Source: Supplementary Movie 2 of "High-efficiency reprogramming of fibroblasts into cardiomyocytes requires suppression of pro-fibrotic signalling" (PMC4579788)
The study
The authors infect cultured mouse fibroblasts with retroviruses carrying heart-related transcription factors, with or without muscle microRNAs and small molecules, and test how far the cells convert into cardiomyocyte-like cells.

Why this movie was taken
It belongs to the tests of adding two microRNAs to the factors. The cells are mouse embryonic fibroblasts (C57BL/6, E14.5) infected with GHMT2m, that is GATA4, Hand2, Mef2C and Tbx5 plus miR-1 and miR-133, filmed at day 11. No small-molecule treatment is named in the caption. It is a single panel of live, unstained cells in greyscale transmitted light (it looks like phase contrast); there is no fluorescent marker, so brightness does not report any protein. The methods say such videos were taken on an inverted microscope with a CCD camera at 25 °C. The file has 51 frames; the frame interval, real duration and scale are not given, and no clock, label or scale bar is visible in the first and last frames.

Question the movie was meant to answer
Do any cells in this culture move or change shape on their own at this stage, and if so which ones and in what pattern over time?

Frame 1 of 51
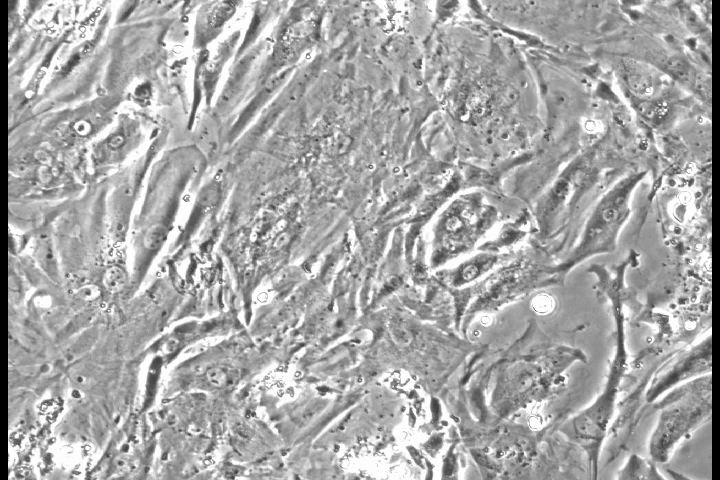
This culture is a population of embryonic fibroblasts being pushed toward a heart-muscle fate, and by day 11 it is probably a mixture of unconverted, partly converted and dying cells. GATA4, Hand2, Mef2C and Tbx5 switch on cardiac genes. In other work, miR-1 and miR-133 promote muscle programmes and dampen fibroblast ones. A cell that converts fully must build sarcomeres, an excitable membrane and a calcium store; each calcium release then lets myosin pull on actin, and calcium reuptake lets the cell relax. Fibroblasts also pull on their surroundings, but slowly, by crawling and by stress-fibre tension, so rhythm and speed are what would separate the two.

The cells now form a crowded, nearly confluent layer. Many are broad and flat, with granules around the nucleus, while others are spindle-shaped and edged by bright halos, which means they are thicker. One elongated cell, enlarged here, has a single oval nucleus with nucleoli near one end and a blunt opposite end meeting a thin, flat sheet of cytoplasm. Refractile clumps are probably dead cells and debris. No striations are resolved, and shape alone cannot identify a cardiomyocyte. A still frame cannot show contraction, so this is the reference for later cell shapes.

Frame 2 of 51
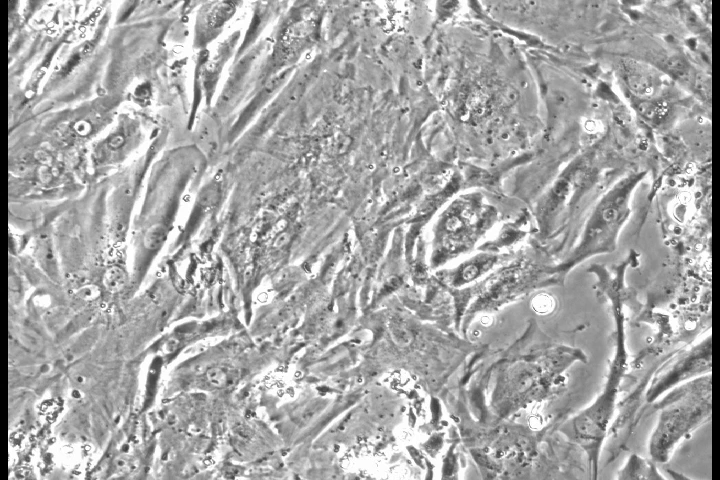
The large granular cell beside the elongated one is already moving internally: near its tapered end, which lies against a refractile clump, granules shift back slightly toward rest over this one step. A cell that had pulled on its contents just before filming and is now relaxing would do this, with myosin heads releasing actin as calcium falls, but one step cannot show the pull itself. The shift is only a small fraction of a nuclear diameter, and the cell's outline does not visibly move.

The elongated cell enlarged here is quiet. Its nucleus, blunt end and bright flanks keep their positions, and the tapered process of the neighbour that points toward the blunt end also holds still. That is what adherent cells under steady tension look like, although a beating cell also spends time relaxed. At 25 °C, cooler than body temperature, spontaneous pacing and calcium reuptake would probably be slowed.

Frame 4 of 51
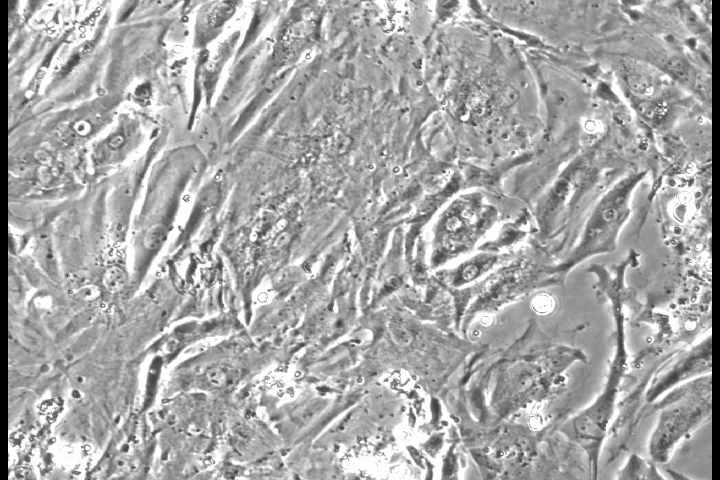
The large granular cell finishes settling at its tapered end and begins a new contraction in its middle: by frame 4, granules on either side of its centre have started to move toward each other while its edges stay put. Converging contents inside fixed edges are what internal shortening against firm adhesions should produce. Actomyosin pulling the two halves together, probably after a rise in calcium, would explain it, though calcium is not reported here. The movement is too small to see without following single granules.

The elongated cell stays passive. Its nucleus, blunt end and flank granule keep their spacing, and the tapered neighbour and the thin branched cell beside the open gap also hold their shapes. These cells may be unconverted or merely resting; two steps cannot separate those.

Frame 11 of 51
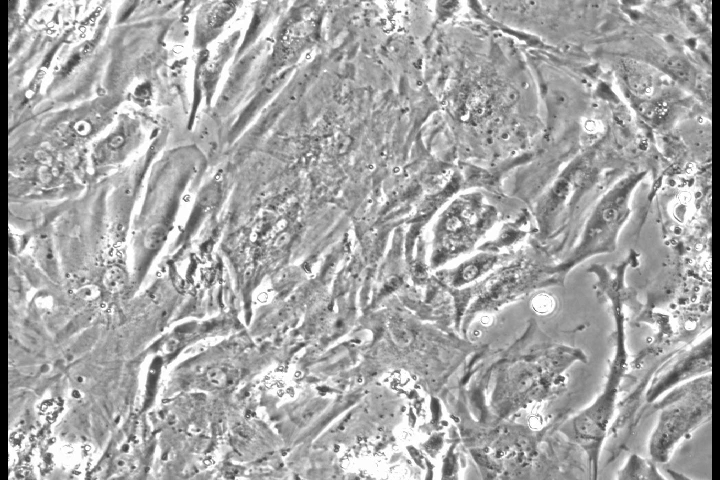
The large granular cell completes a weak contraction and relaxes. Granules on both sides of its middle converge most at about frames 5 to 6, then return to their places by frames 8 to 11. The shift and full return fit a twitch better than crawling, which would leave a net displacement. The cell's edges barely move, so most of the shortening is probably taken up inside, against its adhesions.

A second cell then stirs. In the flat cell bordering the open gap, granules around the nucleus shift at about frames 9 to 11, when the large cell is already at rest. Two cells active at different times suggests that each has its own trigger. The elongated cell does not join in: its nucleus, blunt end and flank granule stay where they were, and the tapered neighbour and branched cell keep their outlines. Shortening proteins such as sarcomeric myosin are inferred, not seen.

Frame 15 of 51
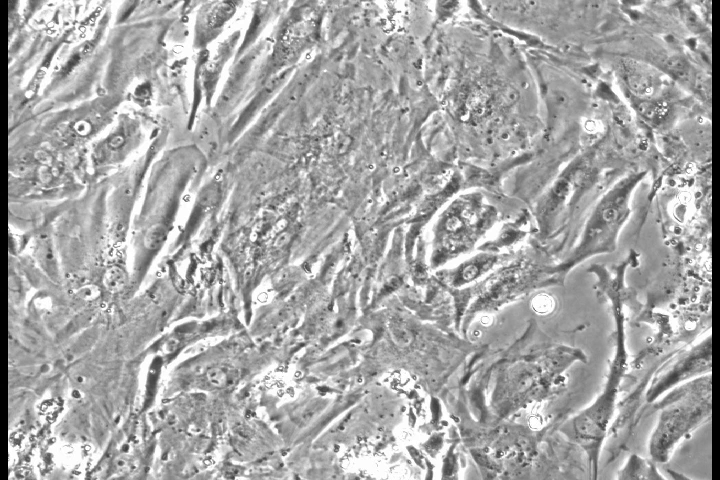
Small, local movements replace whole-cell quiet over these four steps. The flat cell at the open gap is still shifting its granules at frames 12 to 13 before settling. The thick neighbour with a ring-shaped nucleolus, next to the elongated cell's blunt end, makes a weaker internal shift at about the same time. The large granular cell flickers faintly in its middle near frame 13, and by frame 15 a thin flank and the end farther from the refractile clump begin to move.

These brief, partial movements could be local calcium releases that recruit myosin in only part of a cell, but that is a guess. The elongated cell remains passive, with nucleus, blunt end and flank granule at fixed spacing and the thin sheet unpulled. Faint shading passes over it, but fringes probably cast by floating material shift in distant parts of the field too, so this says nothing about its contraction.

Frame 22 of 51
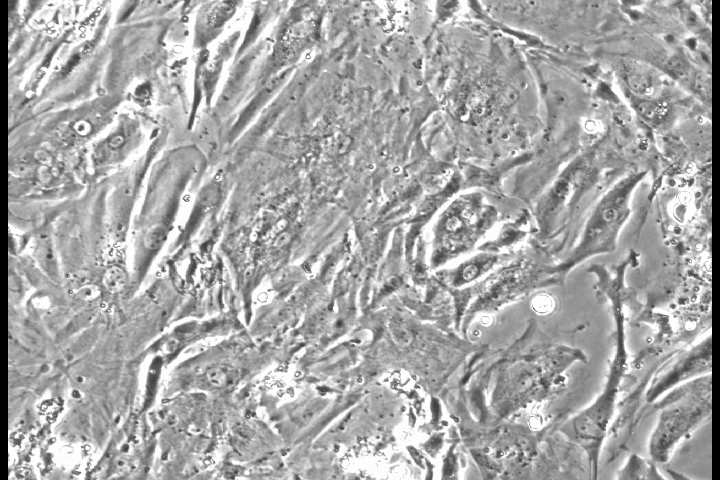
The large granular cell contracts clearly, and the contraction travels along it. Contents near the tapered end start moving at about frame 16. By frames 17 to 19 granules and vacuoles in the middle are pulled toward that end by up to about one twentieth of the elongated cell's nuclear diameter. By frames 19 to 21 the point of convergence has moved into the middle, and by frame 22 much of the movement has reversed. It comes roughly 12 to 15 steps after the previous contraction. A shortening zone that moves like this fits a wave of calcium release more readily than simultaneous activation of the whole cell. In other work, calcium waves in heart cells cause asynchronous contractions of this kind [PMC9842683].

The flat cell at the gap shifts weakly at about frame 19. The body of the tapered neighbour begins its own internal shift at frames 21 to 22. The elongated cell stays still; drifting fringes alter its shading.

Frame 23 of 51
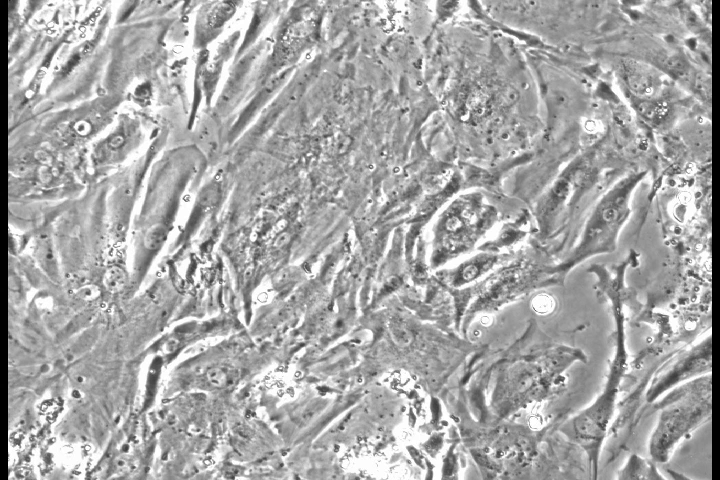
The tapered neighbour is now the most active cell near the elongated one. The small internal shift that began in its body has moved toward its thin process, while the rest of the cell is already settling. A moving zone of displacement like this could be a contraction wave driven by calcium release, although a passing pull from another cell is not excluded. The large granular cell meanwhile finishes relaxing, its granules almost back at rest.

The elongated cell does not contract. Its nucleus looks slightly different, but the same faint fringes shift at this step across several places, including a distant corner of the field, so the shading comes from the light path and not from its myosin. Its blunt end, flanks and granules do not move, and the thin sheet is not pulled.

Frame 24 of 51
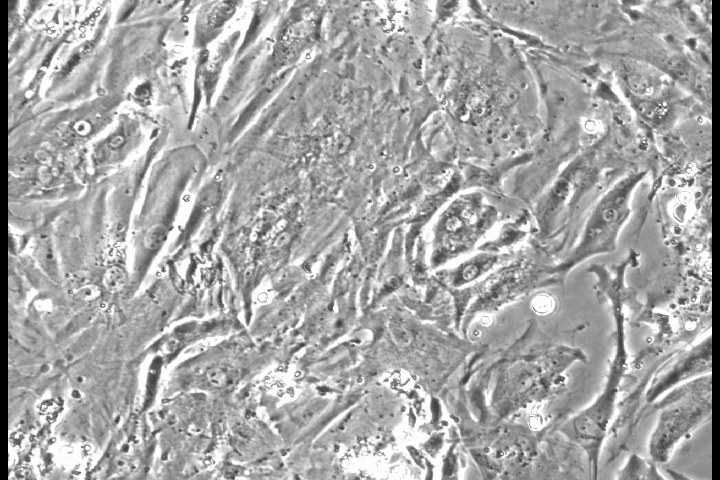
The tapered neighbour begins to relax. Its internal displacement, now mostly near the base of the thin process, is fading, and no part of the cell has been left permanently shifted in its body. A movement that rises and fades in a few steps behaves like a brief contraction, unlike the steady advance of a crawling process. Its process still does not tug the thin sheet in front of it.

The large granular cell is at rest between contractions, its granules back at their earlier spacing, as expected when calcium is stored and few myosin heads hold actin. The thick neighbour with the ring-shaped nucleolus may be starting a weak shift. The elongated cell stays at the same length, with nucleus, nucleoli and flank granule in place. It shows no sign of sharing either neighbour's activity.

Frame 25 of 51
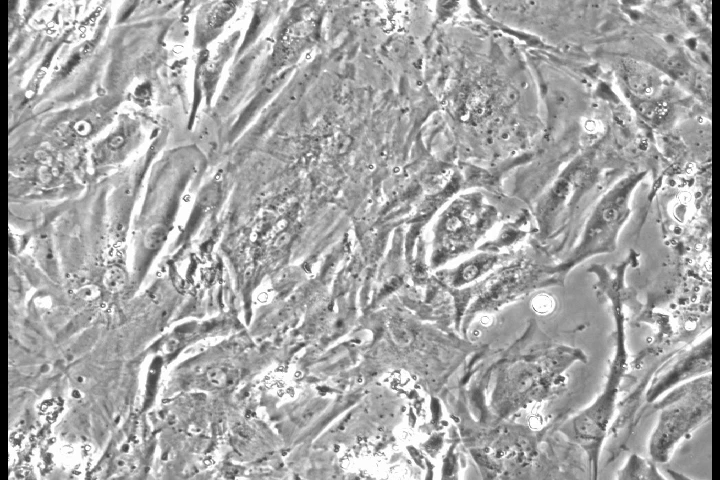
The tapered neighbour returns to its original internal arrangement, completing one brief shift and recovery. Because its contents come back to where they were, the movement fits a contraction and relaxation better than migration. A single event gives it no rhythm.

The large granular cell remains relaxed, with no convergence of its granules. The thick neighbour with the ring-shaped nucleolus still shows a weak shift, close to the limit of what can be followed. The picture texture changes slightly across the whole field at this step, so such faint differences need caution. The elongated cell keeps its nucleus, paired granules and flank granule at the same spacing and is not contracting. The cells are active one at a time, in different places, which argues against a shared electrical trigger spreading through the layer.

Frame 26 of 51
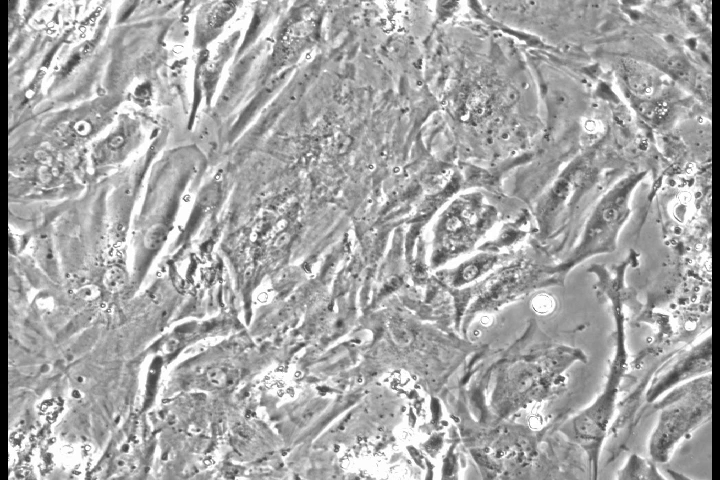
The layer is close to rest in this step. The large granular cell holds its granules at their relaxed spacing, apart from a slight shift at its tapered end that is too brief to follow, and the tapered neighbour stays recovered. This is probably the interval in which calcium has been returned to stores and myosin carries only background tension.

The elongated cell does not contract. Its nucleus looks paler and the cytoplasm toward its tapered end is shaded differently, but fringes shift at the same moment in distant parts of the field and the picture texture is still changing everywhere. The change therefore does not report nuclear depth or tension. Its blunt end, paired granules and flank granule stay in place, and neither the thin sheet nor the tapered neighbour is pulled.

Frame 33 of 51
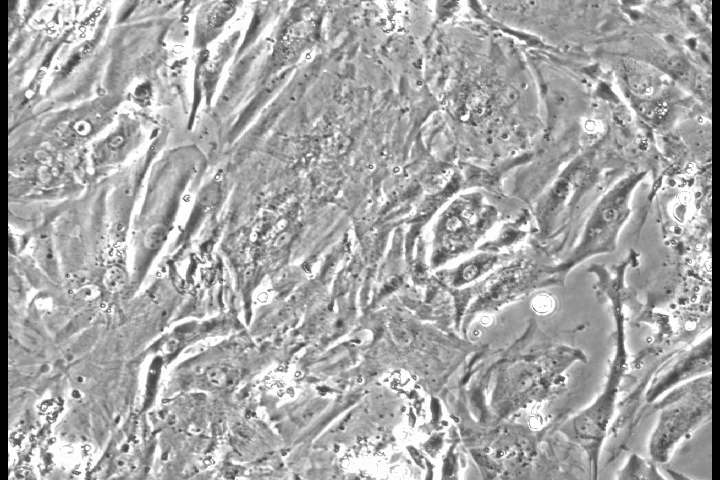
The large granular cell contracts again, about 12 to 15 steps after its previous contraction, which strengthens the case for a pacing process inside it. Movement starts at about frames 30 to 31 and peaks near frame 32, when granules converge on two zones, one near the tapered end and one in the middle. At frame 33 the tapered end and middle are easing while a thin flank and the far end are still displaced. Two zones out of step fit separate calcium-release sites better than one uniform activation, though calcium is not reported.

Other cells act on their own schedules. The flat cell at the gap shifts and recovers at about frames 28 to 31, and the thick neighbour with the ring-shaped nucleolus shifts weakly near frames 31 to 33. A small patch of cytoplasm near the compact haloed cell flickers at frame 27. The elongated cell keeps its length throughout.

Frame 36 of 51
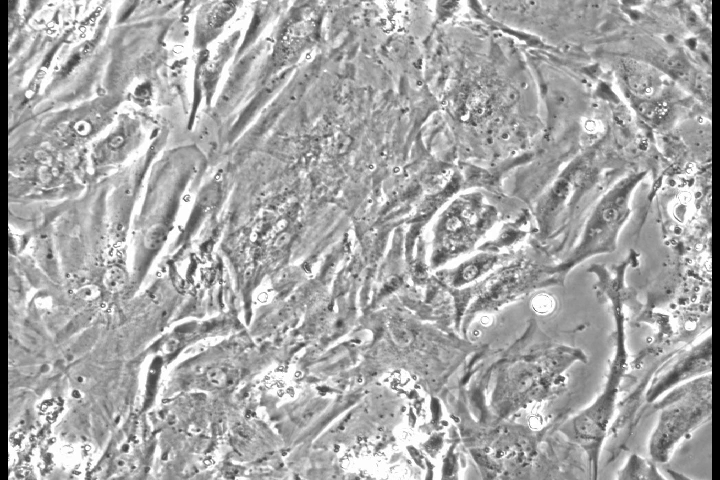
The large granular cell relaxes. Its granules spread back toward their resting spacing over these three steps, first near the tapered end and more slowly in the middle, where a small shift lingers at frame 35. Unequal recovery along one cell could mean that calcium is cleared at different speeds in different regions, or that local adhesions differ; the movie cannot tell these apart. The end farthest from the refractile clump is still slightly displaced at frame 36.

The flat cell at the gap and the tapered neighbour are at rest. The elongated cell also stays still: its nucleus, paired granules and blunt end keep their spacing, and the sheet is not pulled. Its nucleus looks a little greyer, but this accompanies another shift of fringes seen in several distant places and is not evidence of tension in that cell.

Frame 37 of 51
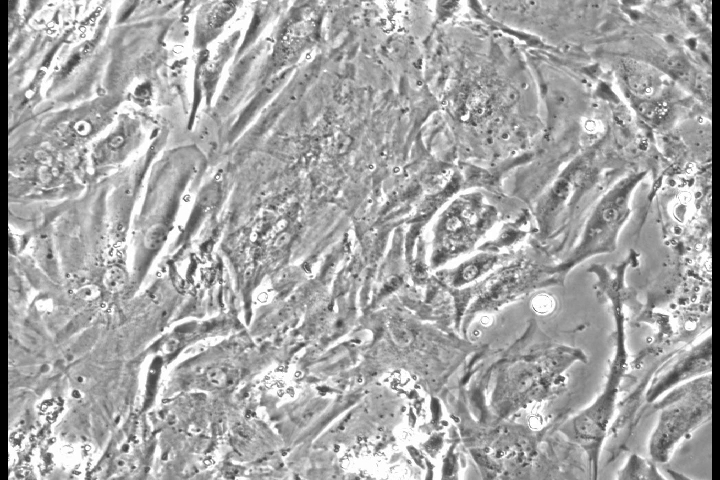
The large granular cell makes only a small local movement in this step. Granules at the end farthest from the refractile clump shift while its tapered end is already relaxed, so one region is still active after the main contraction has passed. A late local calcium release or the trailing edge of a wave could do this; elastic recoil is another possibility.

The elongated cell is not twitching. The apparent paling of its nucleus is again accompanied by fringes moving back in distant parts of the field, and its granules, blunt end and nucleus do not move. The thin sheet, the tapered neighbour and the flat cell at the gap are also steady. The quick reversal therefore carries no information about myosin in the elongated cell.

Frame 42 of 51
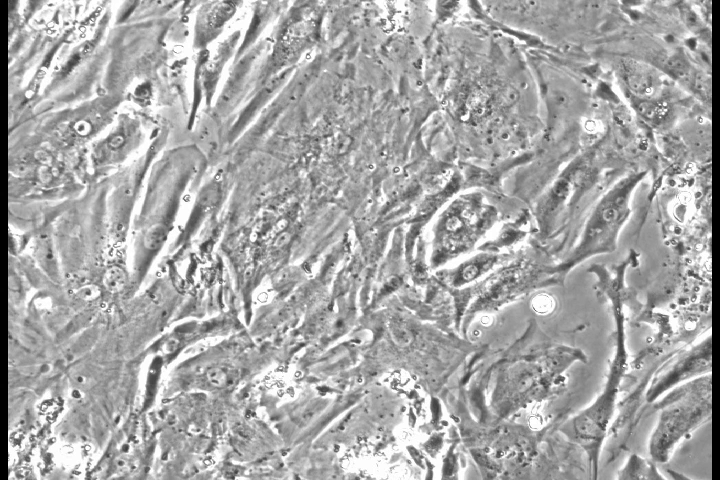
The large granular cell makes a weak, partial shift in its middle at about frames 38 to 39 and is nearly at rest again by frames 40 to 42. This is much smaller than its earlier contractions and its tapered end does not join, so it is probably a local event that failed to spread along the cell. Then it stays quiet, as a cell between full contractions should.

At frame 42 the flat cell at the gap begins another internal shift, about 12 steps after its last one, while the large cell is relaxed. The two cells therefore seem to keep separate time. The elongated cell's nucleus, blunt end, paired granules and flank granule keep their spacing, and neither the thin sheet nor the tapered neighbour is pulled; its changing shading again follows the drifting fringes.

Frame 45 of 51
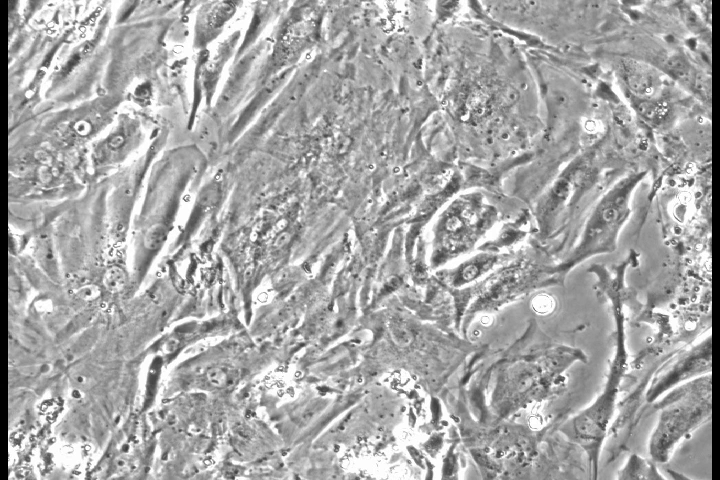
Activity passes from one cell to another without looking synchronised. The flat cell at the gap reaches its largest internal shift at frame 43, its perinuclear granules moving and then returning by frames 44 to 45. The thick neighbour with the ring-shaped nucleolus shifts weakly at about frames 43 to 44. As these fade, the large granular cell starts its next contraction: by frame 45 granules in its middle are moving toward the end farthest from the refractile clump.

The large cell again starts about 12 to 15 steps after its last contraction began, so it probably has its own pacing, with calcium store refilling one possible limit on the interval. The elongated cell stays passive, with granules and blunt end in place and no tug on the thin sheet or tapered neighbour.

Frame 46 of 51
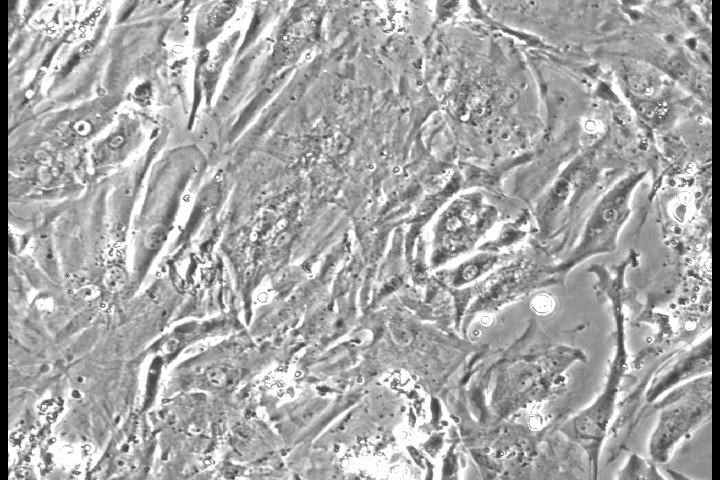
The large granular cell reaches its strongest contraction so far. Granules from its middle and from the end farthest from the refractile clump converge on a zone between them, while the tapered end has barely begun to move. It peaks about 14 steps after the peak near frame 32, matching the earlier spacing. Repeated convergence at a steady interval is what a spontaneously beating cell would show, and calcium-driven myosin pulling against fixed edges is the likely cause. Sarcomeres and calcium remain unseen.

The active zone is now nearer the far end, so the contraction does not always lead from the same place. The elongated cell does not take part: its blunt end, granules and flank stay in place, and its faint shading change at this step is weak. The thin sheet and tapered neighbour are not pulled.

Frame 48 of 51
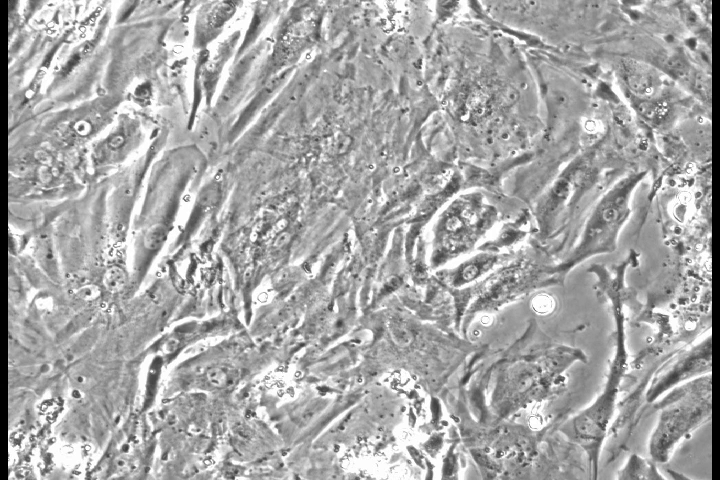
The large granular cell relaxes in its middle and far end while its tapered end takes its turn. By frame 48 granules there are converging, two steps after the peak elsewhere. Shortening has therefore reached the two ends at different times, this time with the far end leading. A wave of calcium release crossing the cell would explain the delay, as would separate release sites with different timing.

At the edge of the field, a granular cell beyond the branched one also begins a small internal shift at frame 48. The flat cell at the gap is at rest. The elongated cell keeps its length, with paired granules, flank granule and blunt end at fixed spacing and neither the thin sheet nor the tapered neighbour tugged. It gives no evidence of contractile activity.

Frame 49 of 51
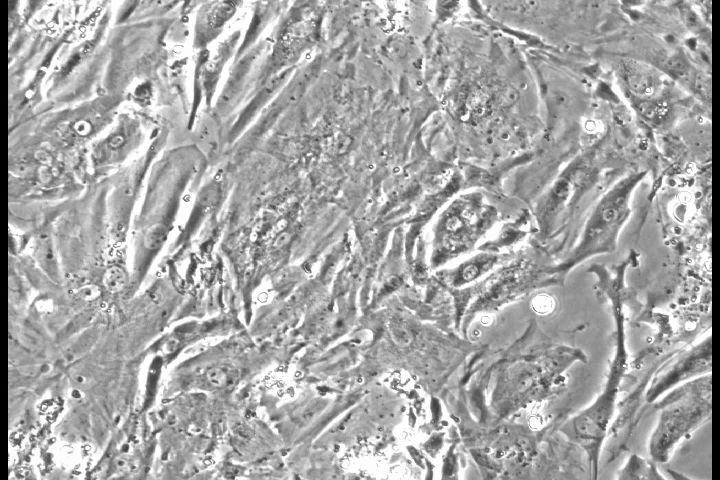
The large granular cell continues to relax. Its far end is back near rest, and the late movement at its tapered end is fading, so the contraction that began a few steps earlier is now nearly over along the whole cell. Relaxation of this kind fits calcium being returned to its store and myosin heads detaching.

In the granular cell at the edge of the field, the small zone of shifted contents has moved farther along the cell, much as the shift in the tapered neighbour travelled earlier. This may be another local contraction wave. The elongated cell remains still, with nucleus, granules and blunt end in place. The whole picture changes slightly in texture at this step, so the slight greying of its nucleus does not show a change in tension.

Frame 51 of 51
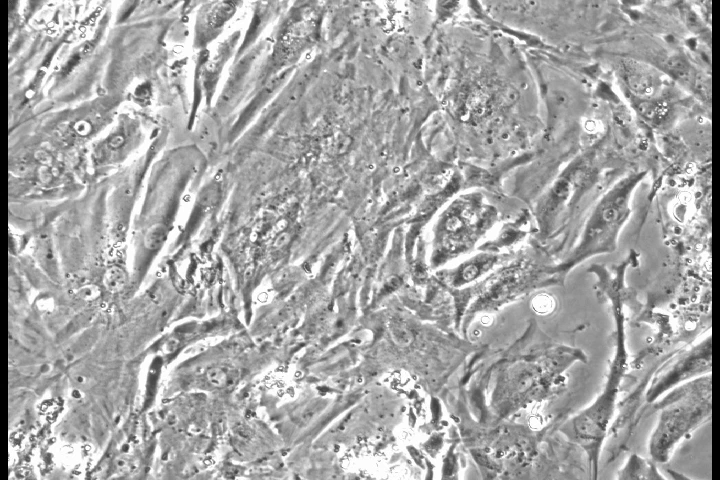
The large granular cell ends the movie relaxed, its granules back close to their resting spacing by frame 50. In the granular cell at the edge of the field, the internal shift moves on and then fades by frame 51. Both recover position, as a brief contraction should.

Across the movie the large cell contracted four times, with peaks roughly 12 to 15 steps apart, and different parts of it shortened at different moments. The flat cell at the gap shifted about four times, less evenly and out of step with it. The tapered neighbour and the edge cell each moved once. This looks like spontaneous activity in several separately timed cells, probably calcium-driven, in a layer where many cells stay still. The elongated cell never shortened; its shading changed with drifting fringes. Real beating rates, calcium and sarcomeres are not shown.

